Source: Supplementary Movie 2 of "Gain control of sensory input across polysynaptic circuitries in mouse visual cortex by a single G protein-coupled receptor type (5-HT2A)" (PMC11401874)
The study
The authors use a light-activated tool, mouse melanopsin fused to the 5-HT2A receptor C-terminus (mOpn4L-5-HT2A), meant to drive the receptor's Gq pathway in chosen cortical cell types, and ask what this does to neuronal activity.

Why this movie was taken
It belongs to the slice tests of the tool. A 250 µm coronal slice including primary visual cortex (V1), from a NEX-Cre mouse injected with floxed viruses, expresses mOpn4L-mCherry-5-HT2A and the calcium sensor GCaMP in pyramidal neurons. Only a green channel is seen, taken to be GCaMP (brighter when calcium rises). This is a control recorded at the end of an experiment without drugs (other movies use TTX, CNQX or U73122), with the same time line. Two-photon imaging at 965 nm, 16x objective, 1.6x zoom; the paper describes 3 min of blue light activation. Single panel; printed clock 0.00 to 180.31, taken as seconds, about 0.73 s per frame. No scale bar.

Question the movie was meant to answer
Does the calcium signal of the cells change during the recording, and if so when and in which cells?

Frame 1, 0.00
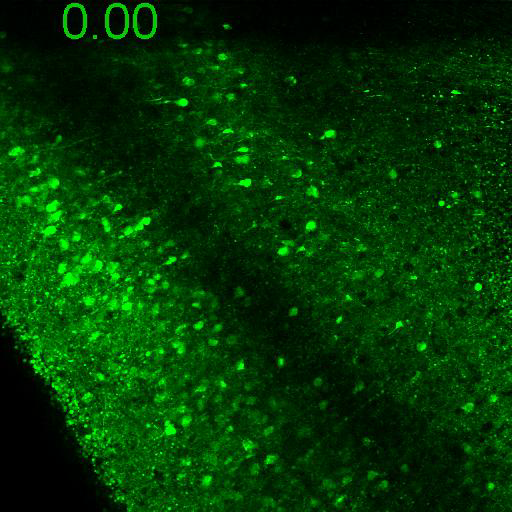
The tissue is a living slice of mouse visual cortex in which NEX-Cre directs GCaMP and the light-activated receptor mOpn4L-mCherry-5-HT2A to pyramidal neurons. These cells normally hold cytosolic calcium very low. Spikes raise it through voltage-gated channels, while a Gq-coupled receptor can raise it through phospholipase C, IP3 and release from the endoplasmic reticulum, or by making the cell more excitable. Blue light should engage that Gq route, and excited neurons could then recruit partners through glutamate synapses. Without drugs, all these routes remain open, so a calcium rise here would not by itself separate them.

The slice keeps its cortical layering: fine, dense neuropil borders the free edge, probably the pia and layer 1, followed by a crowded band of somata, probably layer 2/3. A cell-poor, dimmer band separates these from sparser, deeper neurons, probably layer 5, some with a process still attached. Several somata show a dim centre, as expected when GCaMP is kept out of the nucleus; others are bright throughout, which could mean high expression, raised calcium or poor health. One frame cannot separate these, so this is the reference state. Because the recording comes late, earlier light exposure may also have left receptors or stores altered.

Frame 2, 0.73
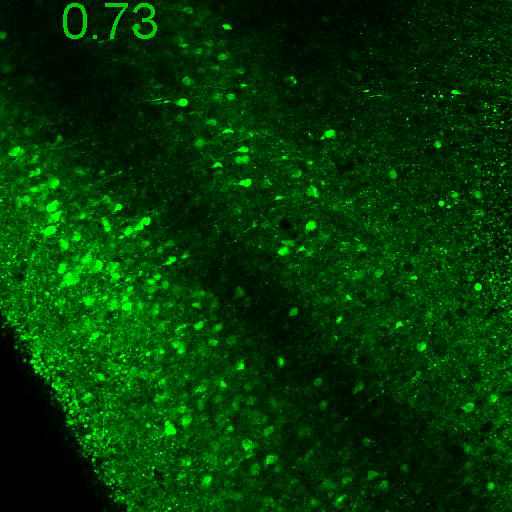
The pyramidal neurons hold their calcium essentially steady over this first 0.73 s. The same somata stand out in the crowded superficial band and in the deeper layer, at nearly the same strength, and no group of cells lights up together. A few deeper somata look slightly fainter, but the difference is too small to separate from frame-to-frame noise, so I would not call it a calcium decline. The apparent gain in the cells and neuropil at the uppermost edge of the field probably reflects incomplete illumination at the start of the first scan, not a calcium rise.

A synchronous burst of spikes would probably have shown up even in this short interval, because GCaMP responds within a fraction of a second. A Gq response needs phospholipase C and IP3 to build up, usually over seconds, so its absence here says little about whether the receptor is working.

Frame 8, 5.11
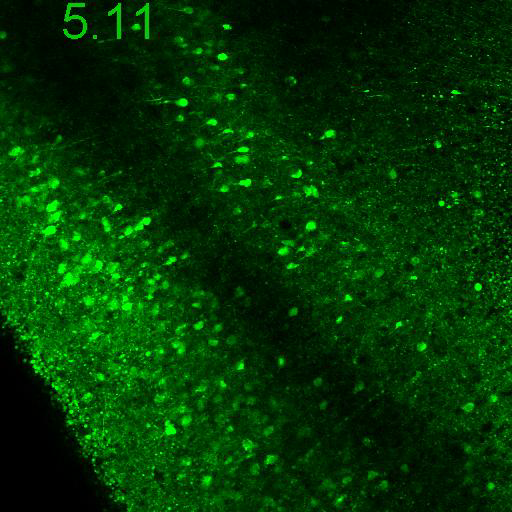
A subset of the deeper pyramidal neurons, probably layer 5, now raises its calcium: by 5.1 s at least fourteen have gained a quarter or more, and two superficial neurons have joined them. Onsets are spread out. A dim neuron at the superficial edge of the deep group nearly doubles within one frame at 2.2 s. Several others start near 2.9 s and climb over successive frames, as does one superficial neuron, up by almost half at 5.1 s. Most neighbours, including cells that were bright from the start, barely change.

The mixed speeds suggest more than one route. A one-frame jump confined to a soma fits a spike burst opening voltage-gated calcium channels. A climb over seconds, in many cells that start close to the beginning of the recording, also fits Gq signalling through store release or slow depolarization and firing. In cultured cells, two-photon scanning at 900 to 1000 nm activated melanopsin, and broader near-infrared scans raised calcium over about 4 s (PMC11974792, preprint). The 965 nm imaging scan could therefore be triggering this receptor, but the frames do not show when blue light began, and spontaneous firing is not excluded.

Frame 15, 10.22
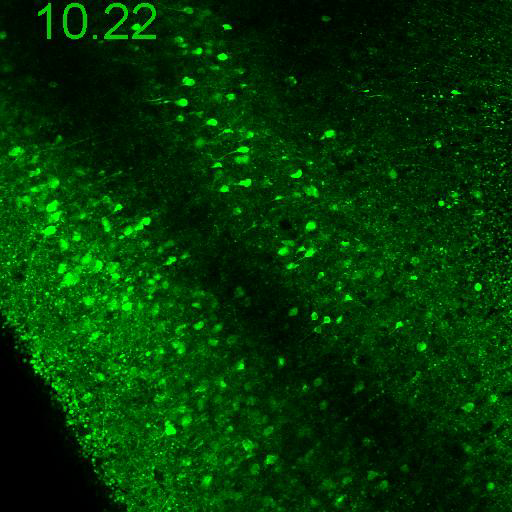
Calcium keeps rising through the deep layer, and at 10.2 s a first group event links deep and superficial cortex. About twenty more deep neurons gain a quarter or more between 5.1 and 10.2 s, most without lighting up together, so roughly a fifth of the deep cells are now clearly above their starting level. This build-up over seconds in many scattered cells is what a receptor-driven response would look like, whether through store release or through raised excitability.

The group event is different. One cell of a small cluster at the superficial edge of the deep layer lights up at about 8.0 s, dims, and is bright again at 10.2 s with two nearly invisible neighbours. Their bright rims around dark nuclei show cytosolic GCaMP in cells that had kept calcium low. In that same frame a patch of superficial neuropil near the pia brightens by about a quarter, and fine radial processes stand out in it, while a small cell between the patch and the cluster doubles.

A rise within one frame across layers fits spikes that invade apical dendrites and their tufts, or deep cells exciting superficial partners through glutamate. The frames cannot separate these two. Most other superficial somata stay near baseline.

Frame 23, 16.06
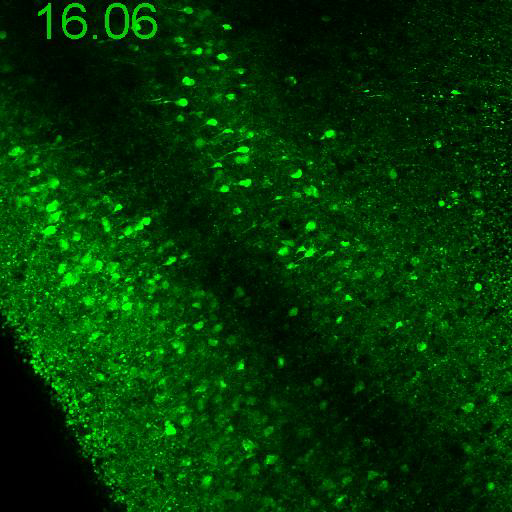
The group event fades in both layers while the wider rise in the deep layer persists. The clustered neurons peak at 10.2 to 11 s, lose more than half of their rise by about 12.4 s, and are close to rest by 16.1 s. The superficial neuropil patch decays in parallel over about five seconds. A one-frame rise followed by a smooth fall fits a brief spike volley, after which pumps and exchangers clear calcium and GCaMP releases it. The parallel recovery supports a shared event, and the return to rest suggests that these cells are healthy.

The scattered deep neurons behave differently. About a fifth of the deep cells remain clearly above their starting level, and the early responders have fallen only a little from their peak near 10 s. One superficial neuron that rose at 3 s has now nearly recovered. In the small elongated group another neuron is newly bright by 16.1 s, with its process visible.

Brief volleys therefore sit on a slower elevation shared by many deep cells. Continuing Gq drive could hold that elevation, and so could repeated firing. Most superficial somata remain near baseline.

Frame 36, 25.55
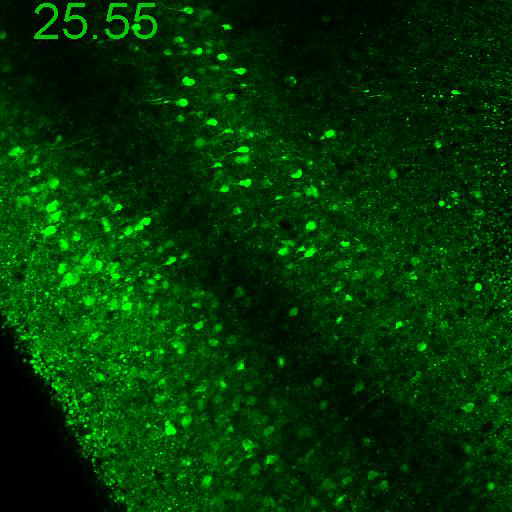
The slow elevation of many deep pyramidal neurons continues, and individual cells switch on and off above it. A neuron high in the deep band flashes near 13 s, relapses, then is bright from 17.5 s to 25.6 s with a process visible. In the small elongated group one neuron fades while its brightest neighbour stays lit. The new cell's rise within two frames fits spiking, and its eight-second persistence suggests continued firing or a slower source of calcium.

At 23.4 s one superficial neuron nearly doubles its signal in a single frame, holds for about two seconds, and is falling by 25.6 s. Its neighbours do not follow, so it probably fired its own burst. Superficial cells can therefore report calcium rises here, even though most remain quiet.

At least thirty of the deep cells remain more than a fifth above their starting level, and the early responders still average about half above it. This is a sustained response in a subset, since the typical deep cell has not risen. Gq signalling would explain its slow shape, but persistent firing or recurrent input could also maintain it.

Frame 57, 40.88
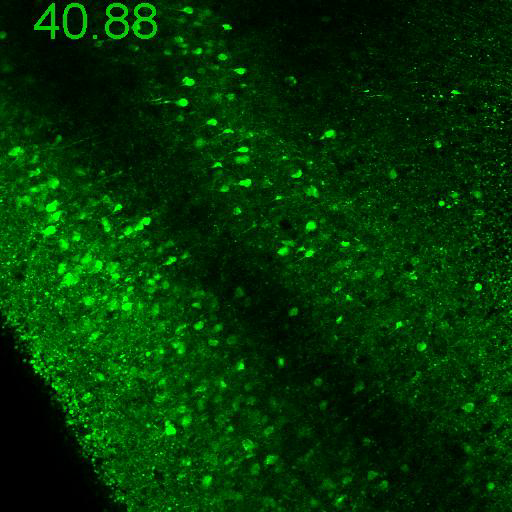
The early calcium response of the deep pyramidal neurons is now running down. Cells more than a fifth above their starting level drop from about thirty to about twenty, and the early responders fall from roughly 50% to 30% above it on average. Many sag together: a bright neuron high in the deep band holds a plateau until about 36 s and then falls, others decline steadily from about 30 s, and the process-bearing cell in the small elongated group is nearly dark at the end. New activation is slight.

This gradual, overlapping decline looks unlike the two- to four-second recovery from the brief group event. It could reflect a tiring receptor pathway, emptying stores, or firing that adapts while pumps and exchangers restore low calcium. In cultured cells a melanopsin construct with the 5-HT2A tail loses about 30% of its response under repeated or long stimulation (PMC6376006), so desensitization is plausible, but nothing here measures it.

Superficial somata have drifted down by about 6%, as have the non-responding deep cells. So uniform a loss is probably bleaching, too small to explain the responders' fall.

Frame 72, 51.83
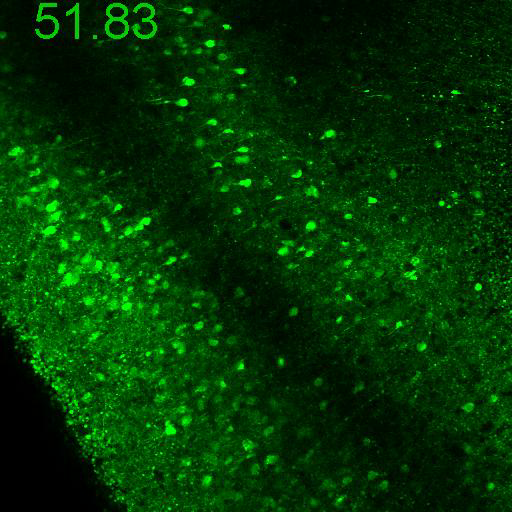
Deep pyramidal neurons produce two local group events in this interval, the second much larger. At 44.5 s, three or more neurons toward the upper end of the deep band rise in one frame with a faint neuropil flash. Two of them relax within a few seconds. The third jumps from near rest to the display ceiling and is still there at 51.8 s, so the shared input probably tipped it into persistent firing or a depolarized plateau, though failing calcium control in a stressed cell would look the same.

At 51.8 s a separate group farther along the band ignites. One cell of a tight cluster starts at 51.1 s, and a frame later about a dozen somata are bright, two of them nearly invisible before, while the surrounding neuropil gains about 40%. A rise within one frame in somata and the processes between them fits a network burst: the neurons probably excite one another through glutamate synapses, and spikes admit calcium into somata, dendrites and axons. Store release alone would be less likely to align separate cells so closely, but Gq-raised excitability could lower the threshold.

Superficial neurons show no matching event.

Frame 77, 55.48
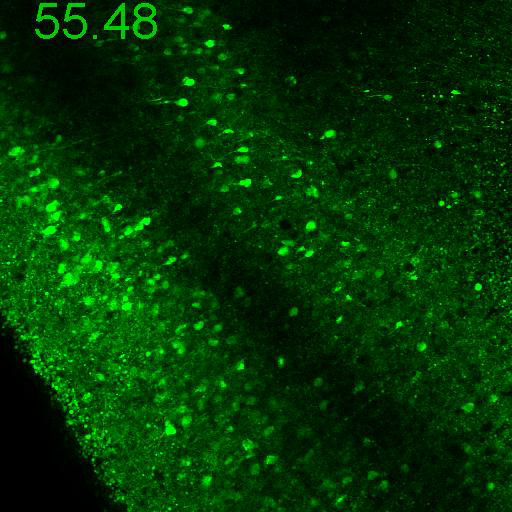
The deep-layer network burst is decaying, and the recruited pyramidal neurons are only partly back to rest. One of the two neurons that had lit up from near invisibility falls fastest, losing most of its rise by 54.0 s. The other is still about twice its resting level at 55.5 s. The tight cluster also remains raised, and its neuropil has lost about half of its flash. A simultaneous onset with uneven decay suggests that one excitatory volley started the event, after which each cell recovered according to how long it fired and how fast it cleared calcium. The fall in the neuropil fits spiking in dendrites and axons that has stopped or thinned.

The neuron that jumped to the ceiling at 44.5 s, higher in the band, does not recover at all, so its state is separate from this burst. One isolated neuron farther from the pia flickers and is bright again at 55.5 s, probably firing on its own.

Superficial neurons remain near baseline, so this burst stayed within the deep layer. Its quick decay argues against store release as the main source of the burst calcium, but says little about any slower Gq effect on excitability.

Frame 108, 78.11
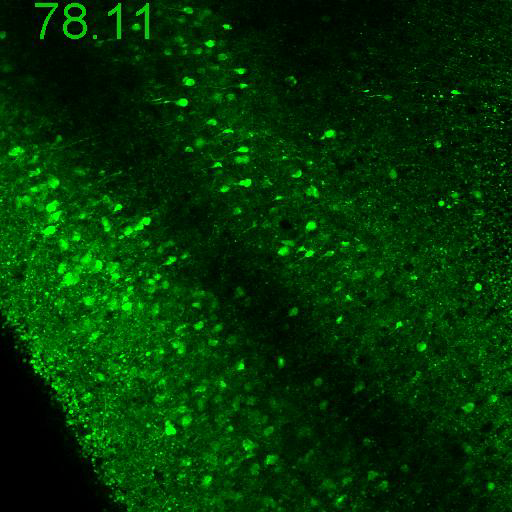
The burst-recruited pyramidal neurons finish recovering, and the deep layer returns to asynchronous activity. By about 60 s the tight cluster and its neuropil have sunk below their level before the burst, one of its cells to about two thirds. These cells had been slightly raised since the first seconds, so the burst appears to have ended that raised state. Synaptic depression, slow potassium currents or loss of background firing could all do this.

Elsewhere single cells switch on without partners. One neuron toward the upper end of the band rises by half between about 59 and 67 s and stays up. Another toward the superficial side, silent until then, comes on near 70 s and fluctuates strongly. In the small elongated group a neuron that had been dark brightens again, and an early responder in the middle of the band recovers much of its former rise. The scattered onsets fit cells firing on their own schedules, set by excitability and background synaptic drive, though Gq-dependent depolarization could favour them.

The neuron that jumped to the ceiling at 44.5 s is still bright. Superficial neurons show no group event.

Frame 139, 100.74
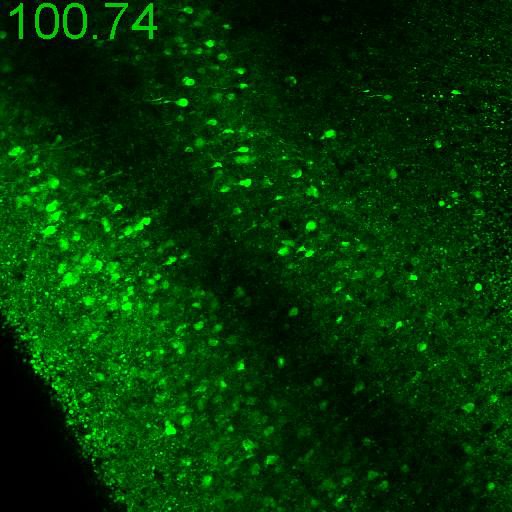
The deep-layer pyramidal neurons remain asynchronously active over these 22 s, with gains and losses in separate cells and no network burst. In the row at the superficial edge of the deep layer one small neuron fades by about 89 s while its neighbours stay bright. Higher in the band another loses more than a third of its signal. Against this, a neuron in the middle of the band doubles between about 84 and 90 s and declines only slowly afterwards, a nearby one rises with it, and a small deep cell flashes for a single frame near 90 s. Several cells recruited by the burst at 51.8 s climb back from their low level.

The single-frame flash fits a short spike burst. The doubling over several seconds fits repeated firing or a slower source such as store release, which the signal cannot separate.

One superficial neuron also rises by about a quarter by 88 s and stays there while the neuropil around it hardly changes, so slow calcium rises are not exclusive to deep cells. The other superficial neurons stay near baseline. Many of the brightest cells barely fluctuate, so their brightness alone should not be read as activity.

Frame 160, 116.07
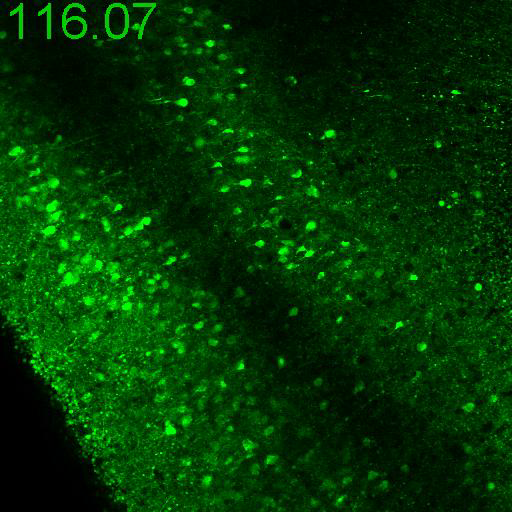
Deep pyramidal neurons fire a second large network burst, six seconds after a smaller one. At 110.2 s a small deep group beside the site of the 51.8 s burst brightens with its neuropil, which gains about a quarter in one frame and fades over about five seconds. At 116.1 s, about ten somata at the superficial edge of the deep band jump within one frame, several from near invisibility, while long-bright cells among them barely change. Between these two sites the layer shows only scattered changes.

Such tight timing fits recurrent glutamate excitation driving spikes and calcium entry. The low resting signal beforehand shows that most recruited cells had kept calcium well controlled. Gq signalling could make bursts easier to ignite, but a spontaneous burst would look the same.

The burst reaches the superficial cortex weakly. In the same frame a small patch of neuropil near the pia, roughly along the apical direction from the burst, brightens by up to about a fifth. Its fine texture suggests apical tufts or axons of the bursting cells rather than superficial somata. Separately, a few superficial cells elsewhere rise slowly from about 107 s and recover by about 115 s.

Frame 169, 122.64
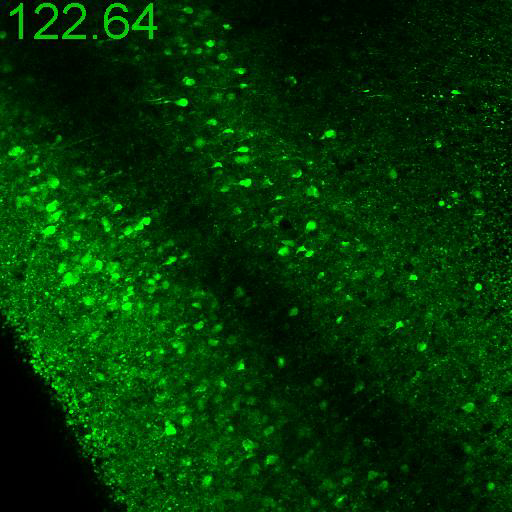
The second large burst ends, but it leaves two of its deep pyramidal neurons changed. Most recruited cells fall within a few seconds: the brightest has lost over two thirds of its rise by 119.7 s and is close to rest at 122.6 s, and the faint patch near the pia has faded too. Long-bright cells hold steady. This rapid recovery fits a brief volley of recurrent excitation that stops on its own, probably through inhibition, synaptic depression or potassium currents, after which pumps and exchangers clear the calcium.

One neuron behaves differently. It had been near rest, jumped with the burst to more than twice its resting signal, and is still that high at 122.6 s with strong fluctuations. A second rose with the burst and is climbing further while its neighbours recover. A volley can therefore switch single cells into a lasting state.

The fluctuations fit repeated firing, sustained by intrinsic persistent currents or by Gq-raised excitability; store release could add to the smoother climb. Known 5-HT2A excitation of layer 5 cells in prefrontal cortex likewise prolongs ongoing firing for many seconds (PMC5778113), but the movie does not show whether the receptor acts here. Superficial somata stay near baseline.

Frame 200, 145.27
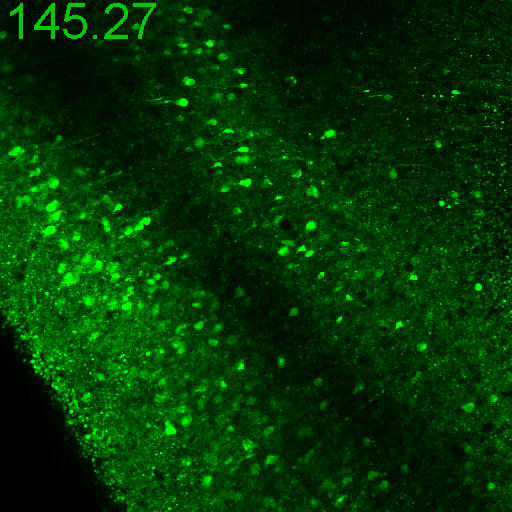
The deep-layer pyramidal neurons show no new group event for almost 23 s, but the two neurons switched on by the burst at 116.1 s stay on. One keeps fluctuating at about twice its resting signal, and the other settles near double and holds, while the rest of the recruited cells remain at rest. Their calcium has now outlasted the volley by nearly half a minute, far longer than clearance after one burst should take. Continued firing is the likeliest reason for the fluctuating cell. A steadier source, such as tonic firing or store release, would fit the other, and Gq signalling could support either.

Elsewhere changes are scattered. One isolated deep neuron farther from the pia, silent since the burst, is flickering again by about 141 s. A neuron at the superficial side of the band and one in the burst region brighten intermittently, and one near the upper end dims. These fit occasional firing by single cells.

After the burst, synaptic depression, inhibition or slow potassium currents may hold the wider network below threshold. Superficial neurons and neuropil hold steady, so the lasting rise concerns individual cells, not the layers as a whole.

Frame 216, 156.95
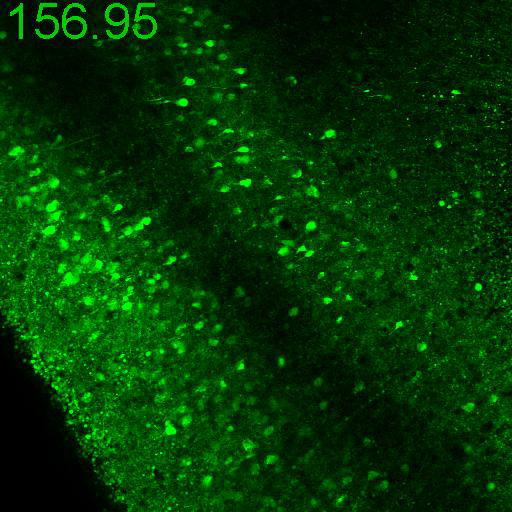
The deep-layer pyramidal neurons remain asynchronous, and the clearest event is another single cell switching on. This neuron, near a steadily bright small soma farther along the deep band, starts at about 154.8 s and reaches more than twice its resting signal by 157.0 s. The rise takes two to three seconds and recruits no neighbour, so the cell probably began a run of firing by itself; a single volley would have lifted it within one frame, and store release is a slower alternative. A neuron at the superficial edge of the band also becomes clearer, flickering as it has before.

Just above the newly lit cell, the neuron switched on by the burst at 116.1 s fluctuates at a somewhat lower level after about 151 s but remains about twice its rest. Its raised state has lasted 40 s, and the second lasting cell from that burst is also still high. Firing that slowly adapts would fit the weakening.

There is no group event in this interval. Superficial neurons, neuropil and the long-bright deep cells hold steady, so the long-lasting rises stay confined to a few deep cells and no slow, layer-wide rise is visible.

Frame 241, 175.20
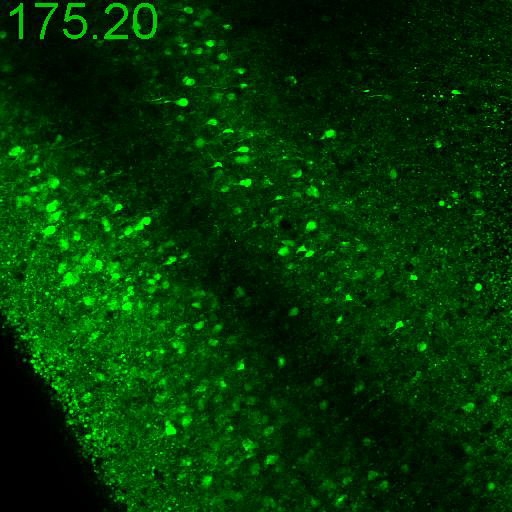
Deep pyramidal neurons at the upper end of the band fire together once more, while the long-lasting cells elsewhere finally recover. At 171.6 to 172.3 s at least four neurons there jump within one or two frames, some doubling, and the neuropil around them brightens by about a fifth. All are falling by 173 s and close to rest by 175.2 s. This fits another brief network burst with spike-driven calcium entry, probably through recurrent excitation. It is in the region that was active at 44.5 s, and the neuron then driven to the ceiling has stayed bright.

The persistent single-cell states end separately. The neuron switched on by the burst at 116.1 s loses most of its rise by about 163 s, after some 45 s. The one that came on near 155 s holds a plateau until about 171 s and then falls within a few seconds. Such plateaus with a clear end fit prolonged firing that stops, after which pumps and exchangers lower calcium, rather than cells losing calcium control. Store release could have contributed.

Superficial neurons show no matching event and stay near baseline.

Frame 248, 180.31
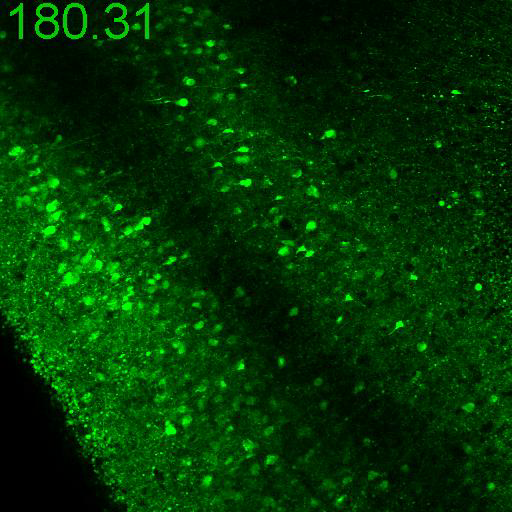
The deep-layer pyramidal neurons end the recording quiet apart from small single-cell changes: two or three dim further, one process-bearing neuron farther along the band keeps brightening, and no group lights up together.

Over the three minutes calcium did change, mainly in deep neurons, probably layer 5, and in two ways. About a fifth of them rose within the first ten seconds, stayed raised for tens of seconds and largely sank back by about a minute. That slow, shared shape is compatible with a Gq-driven response that fades, although no drug or light marker in this movie tests it. On top came brief local group events at about 10, 44, 52, 110, 116 and 172 s. Most of their cells cleared within seconds, as expected for spike volleys. The spacing is irregular and the sites differ, so there is no single rhythm. A few cells stayed high for tens of seconds after such events, and the one driven to the ceiling at 44.5 s never recovered.

Superficial somata mostly end near where they began, but a few rose briefly, one rose lastingly, and superficial neuropil took part at 10 and 116 s.

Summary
Pyramidal neurons in this drug-free slice of mouse visual cortex keep resting calcium low. Spikes can raise it through voltage-gated channels, and the light-activated receptor could raise it through Gq and IP3 or by increasing excitability. GCaMP reports the sum of these routes.

From 2 to 10 s about a fifth of the deep neurons, probably layer 5, brightened, some in one frame and others over several seconds. As a group they peak near 10 s, about 70% above their starting level, are still about half above it at 26 s, and fall to about 20% by 58 s. Brief local group events sit on top of this response: near 10 s together with superficial neuropil, at 44.5 s, at 51.8 s with brighter deep neuropil, at 110 s, at 116 s with a faint patch near the pia, and at 172 s. Each begins within one or two frames, and most recruited cells recover within seconds, probably as firing stops and pumps and exchangers clear the calcium. A few stay high far longer: two from the 116 s burst for over 40 s, and one from 44.5 s to the end. Most superficial somata stay near baseline apart from a small uniform decline, probably bleaching, but a few rise.

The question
Yes, calcium changes, mainly in a subset of deep pyramidal neurons. The early shared rise is seen at 5.11, 10.22 and 16.06 s and its decline at 40.88 s; bursts are seen at 51.83 and 116.07 s, and partial or near-complete recovery at 55.48 and 122.64 s. Two superficial neurons rise at 3 to 6 s, one near 23 s and one lastingly from about 80 s.

The movie shows when and where, but not the cause, because light onset is unmarked and no blocker is present. The companion recordings help a little. The same early-rise test finds 43 of 398 sites here, against 9 and 5 when applied at later times. It finds 18 of 170 in the control made at the start, 11 of 334 with TTX and CNQX, and none of 410 with TTX, CNQX and U73122. With U73122 alone, 8 of 306 pass, no more than at later times (6 and 7). This fits a phospholipase C-dependent response tied to the start of the recording, part of which does not need spikes or AMPA/kainate transmission. Each condition is one movie of a different field, so it remains a suggestion.

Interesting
First, many deep cells share a slow rise at the start. The imaging scan may itself drive the receptor, since two-photon light at 900 to 1000 nm activates melanopsin in cultured cells (PMC11974792, preprint). Confidence is high for the rise and moderate for a Gq cause. Scanning at 965 nm without blue light, in slices with and without the receptor, would test it.

Second, deep neurons fire in brief local groups at irregular intervals, and two events also light neuropil nearer the pia. Recurrent excitation with spikes entering apical dendrites would explain this. Confidence is high for the synchrony and moderate for the mechanism; faster imaging along the apical dendrites, with and without CNQX, would help.

Third, the same burst leaves most cells at rest but switches a few on for tens of seconds. 5-HT2A excitation in prefrontal layer 5 prolongs ongoing firing for many seconds (PMC5778113), so receptor-supported persistent firing is possible, but store release or stress in the cell is not excluded. Confidence is low for the mechanism. Patch recording during imaging, then TTX, U73122 or store depletion, could separate these.

